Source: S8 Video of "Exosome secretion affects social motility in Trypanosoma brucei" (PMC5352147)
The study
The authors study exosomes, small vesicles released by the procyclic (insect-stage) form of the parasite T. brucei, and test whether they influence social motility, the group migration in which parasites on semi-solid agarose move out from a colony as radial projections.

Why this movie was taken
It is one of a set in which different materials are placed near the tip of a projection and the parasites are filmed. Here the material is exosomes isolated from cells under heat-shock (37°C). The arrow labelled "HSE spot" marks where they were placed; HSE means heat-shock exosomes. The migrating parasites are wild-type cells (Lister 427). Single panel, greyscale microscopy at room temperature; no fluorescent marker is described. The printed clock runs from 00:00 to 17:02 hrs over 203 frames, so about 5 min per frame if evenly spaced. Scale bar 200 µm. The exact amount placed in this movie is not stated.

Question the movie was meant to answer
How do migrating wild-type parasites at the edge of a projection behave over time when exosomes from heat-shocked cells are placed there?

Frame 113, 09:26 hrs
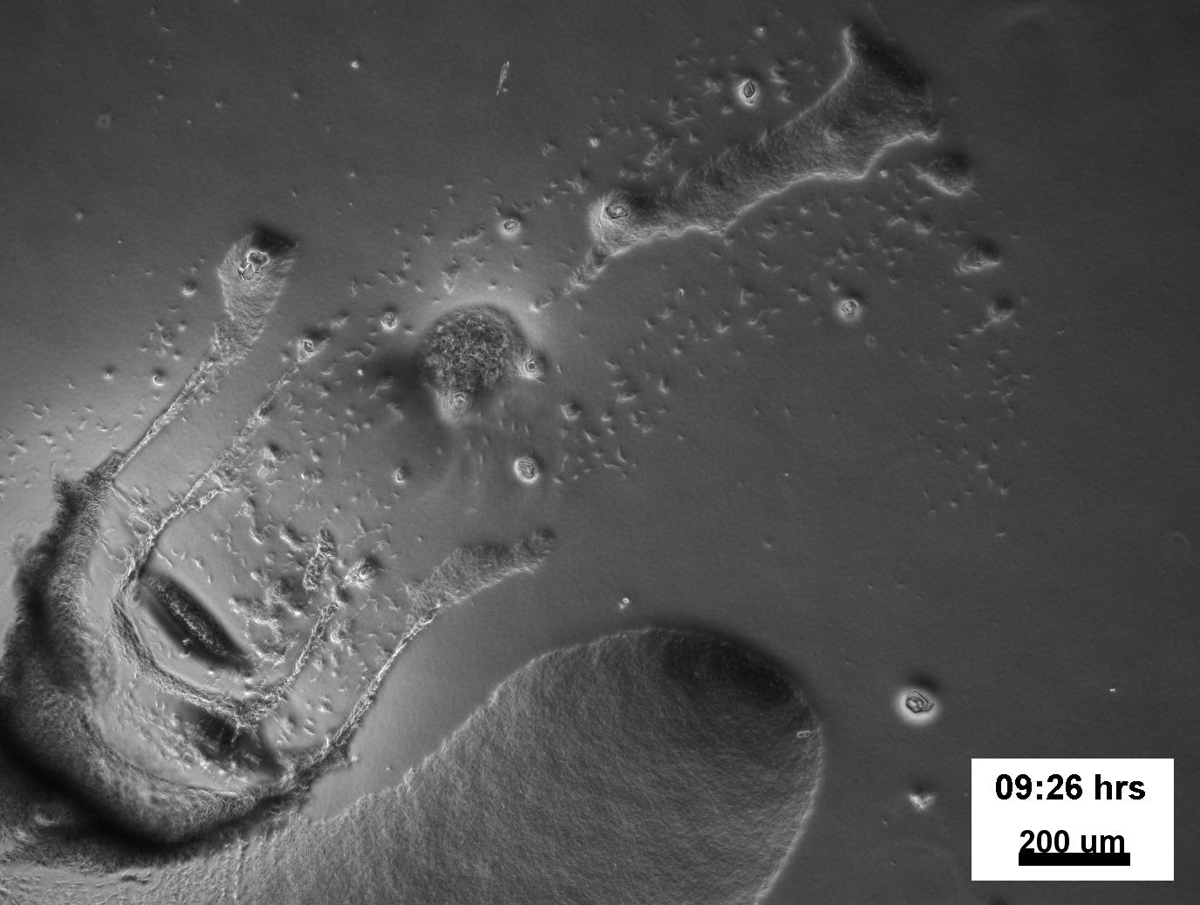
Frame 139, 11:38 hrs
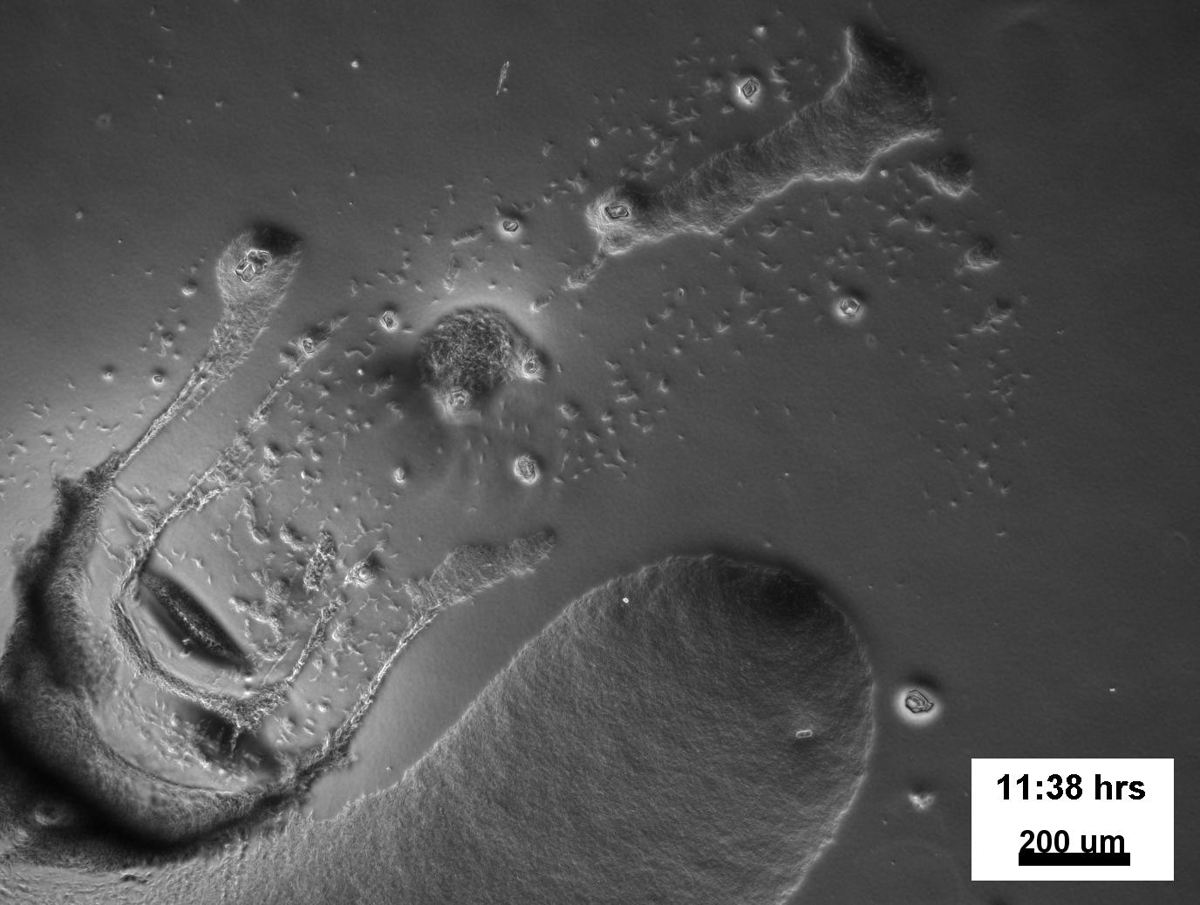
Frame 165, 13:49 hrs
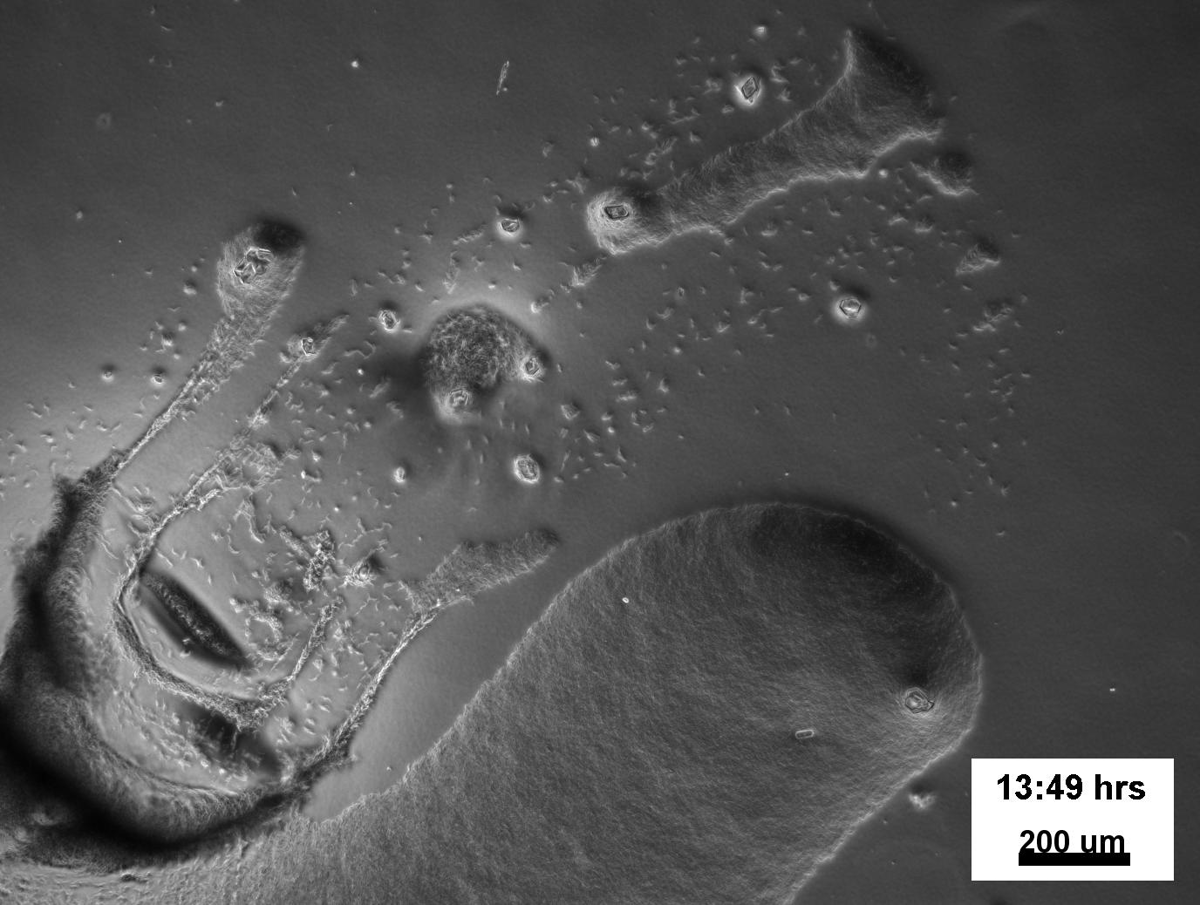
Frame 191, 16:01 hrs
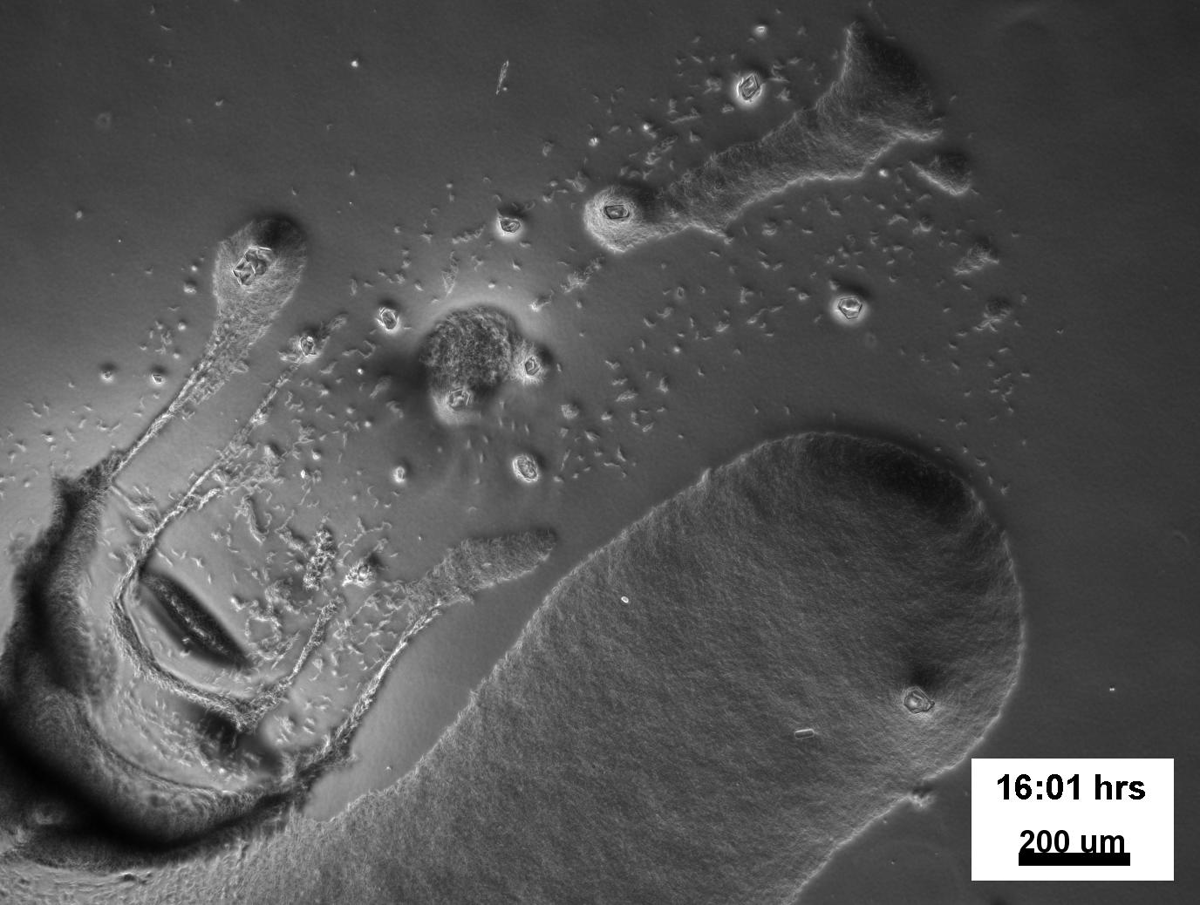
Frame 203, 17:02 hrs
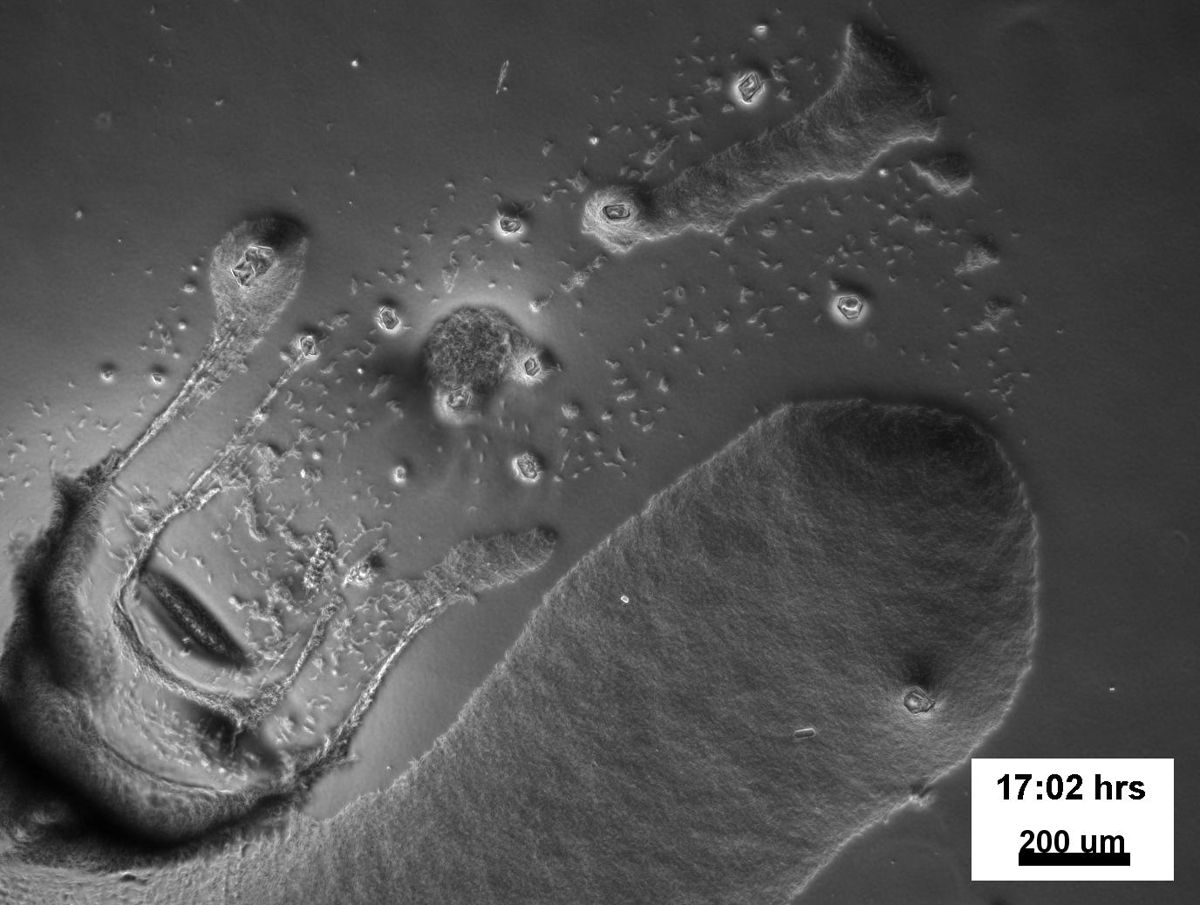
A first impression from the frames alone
Sudden capillary-like capture of a crystal diverts the projection front. Frames show a narrow bridge to the crystal at 11:58 and encirclement by 12:03, about 120 µm in ten minutes, many times the usual spreading rate. Forward advance then slows to about 40 µm/h and later recovers. Inference: merging of two fluid menisci redistributed film and cells. Passive wetting could therefore imitate attraction or steering in assays that score projection direction. A later particle contact gave no comparable surge, which suggests a size or meniscus threshold.

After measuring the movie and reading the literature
Parasite front snaps onto debris before normal contact
In two films of trypanosomes spreading over agar, the edge of the colony made a sudden local jump or cusp onto a particle at 6 of the 7 contacts examined, probably because two liquid edges merged, although the liquid itself was never seen.

The tests that would settle the cause, labelled fluid, faster sampling and graded inert beads with surfactant, do not exist in these movies. What follows is therefore a confirmed jump with an inferred mechanism.

Trypanosome projections spread as thin, wet sheets. In S8 at frame 142 about 24 µm of bare agar separates the rim from a bright halo around a crystal. One interval later a narrow neck joins them, and by 144 cells surround the crystal. The field is still and nothing is spliced. The halo had stayed about 100 µm wide, and no cell signal rose inside it before 143. The edge approached at about 47 µm/h, then the cell front moved about 140 µm in ten minutes, most of it cells filling the existing halo.

A jump or cusp appears at 6 of 7 contacts judged by eye: 3 of 4 in S8 and 3 of 3 on the untreated S5 plate. Exosomes are therefore not required. The failure is V-shaped debris, larger than captured particles, so a size threshold is not supported; a missing meniscus might explain it, but that is a guess from one object. Only the crystal has a measured gap and an empty halo beforehand.

The forward slowdown is undecided. Tip projections fell to about 30 µm/h at frames 142-148 and far-sector growth declined; the 45-degree ray also dipped, and the 90-degree ray fell and stayed low. But a similar dip followed the rod contact and a milder one came at 130-136, a bare-agar ray ran at 73 then 67 µm/h, and tip-sector growth barely changed. Segmentation leaks limit all of these.

Capillary merging, then swimming into the wetted area, is the best account, at about 0.75. Against it, S6 shows isolated cells on a deposit before the film, S5 shows a small bulge before contact, and the gap at the crystal brightened before the bridge, perhaps only from the arriving rim. Cells crossing first, or attraction, cannot be excluded.

The source text searched does not discuss this, and Fig 12 shows neither S8 nor S5. The nearest opened paper shows surface tension holding a B. subtilis swarm edge until a local breach. No trypanosome match was found, though two word searches were uninformative. What is left as new is a small case of known physics. It is a caution for reading local outlines near debris; no change in the overall direction of a projection was shown.

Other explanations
1. Individual cells cross first and the film follows (about 0.12). For: isolated cells on the S6 deposit at frame 13, and a 5 min gap is ample for swimmers. Against at the crystal: halo change and texture at baseline through 142.
2. Attraction toward particles (about 0.08). For: S5 bulge at frame 56. Against: no acceleration seen until the last ~24 µm at the crystal; jumps also on an untreated plate.
3. Imaging artefact (below 0.02): steady field, multi-frame sequel.
4. Exosome-specific effect (about 0.02): 3 of 3 S5 contacts without exosomes.
5. Subsidiary claims. Film redistribution slowing the tip: undecided, measurements on both sides. Size threshold: not supported; dependence on a meniscus is possible but rests on one negative particle.

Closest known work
Nearest opened: PMC4616241 (passages), B. subtilis. Same: colonies contain water, surface tension holds the edge, and a local breach releases a stream of cells. Differs: bacteria, surfactin, no jump to a particle. Left as new: only the case of a trypanosome front jumping onto debris.
PMC7987620 and PMC2813273: word searches returned no match at all, even for general words such as 'boundary' or 'merge', so they are weak evidence of absence. PMC11653114: hits only in references.
PMC7426175 (listing only): group movement toward E. coli, a directional assay of the kind debris might locally confuse. PMC4613199 (listing only): film flow in B. subtilis swarms. PMC12856891 (listing only): capillary bridges between surfaces.

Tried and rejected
Three texture segmentations leaked at the dark tip or joined debris early. Automatic front positions on debris in checks latch onto the debris itself and were not used; kymographs and images were. Not supported: size threshold, exosome-specific effect. Not established: lasting diversion of the whole projection, or a balance between sideways gain and forward loss. S6 withdrawn as a clear repeat because cells preceded the film.

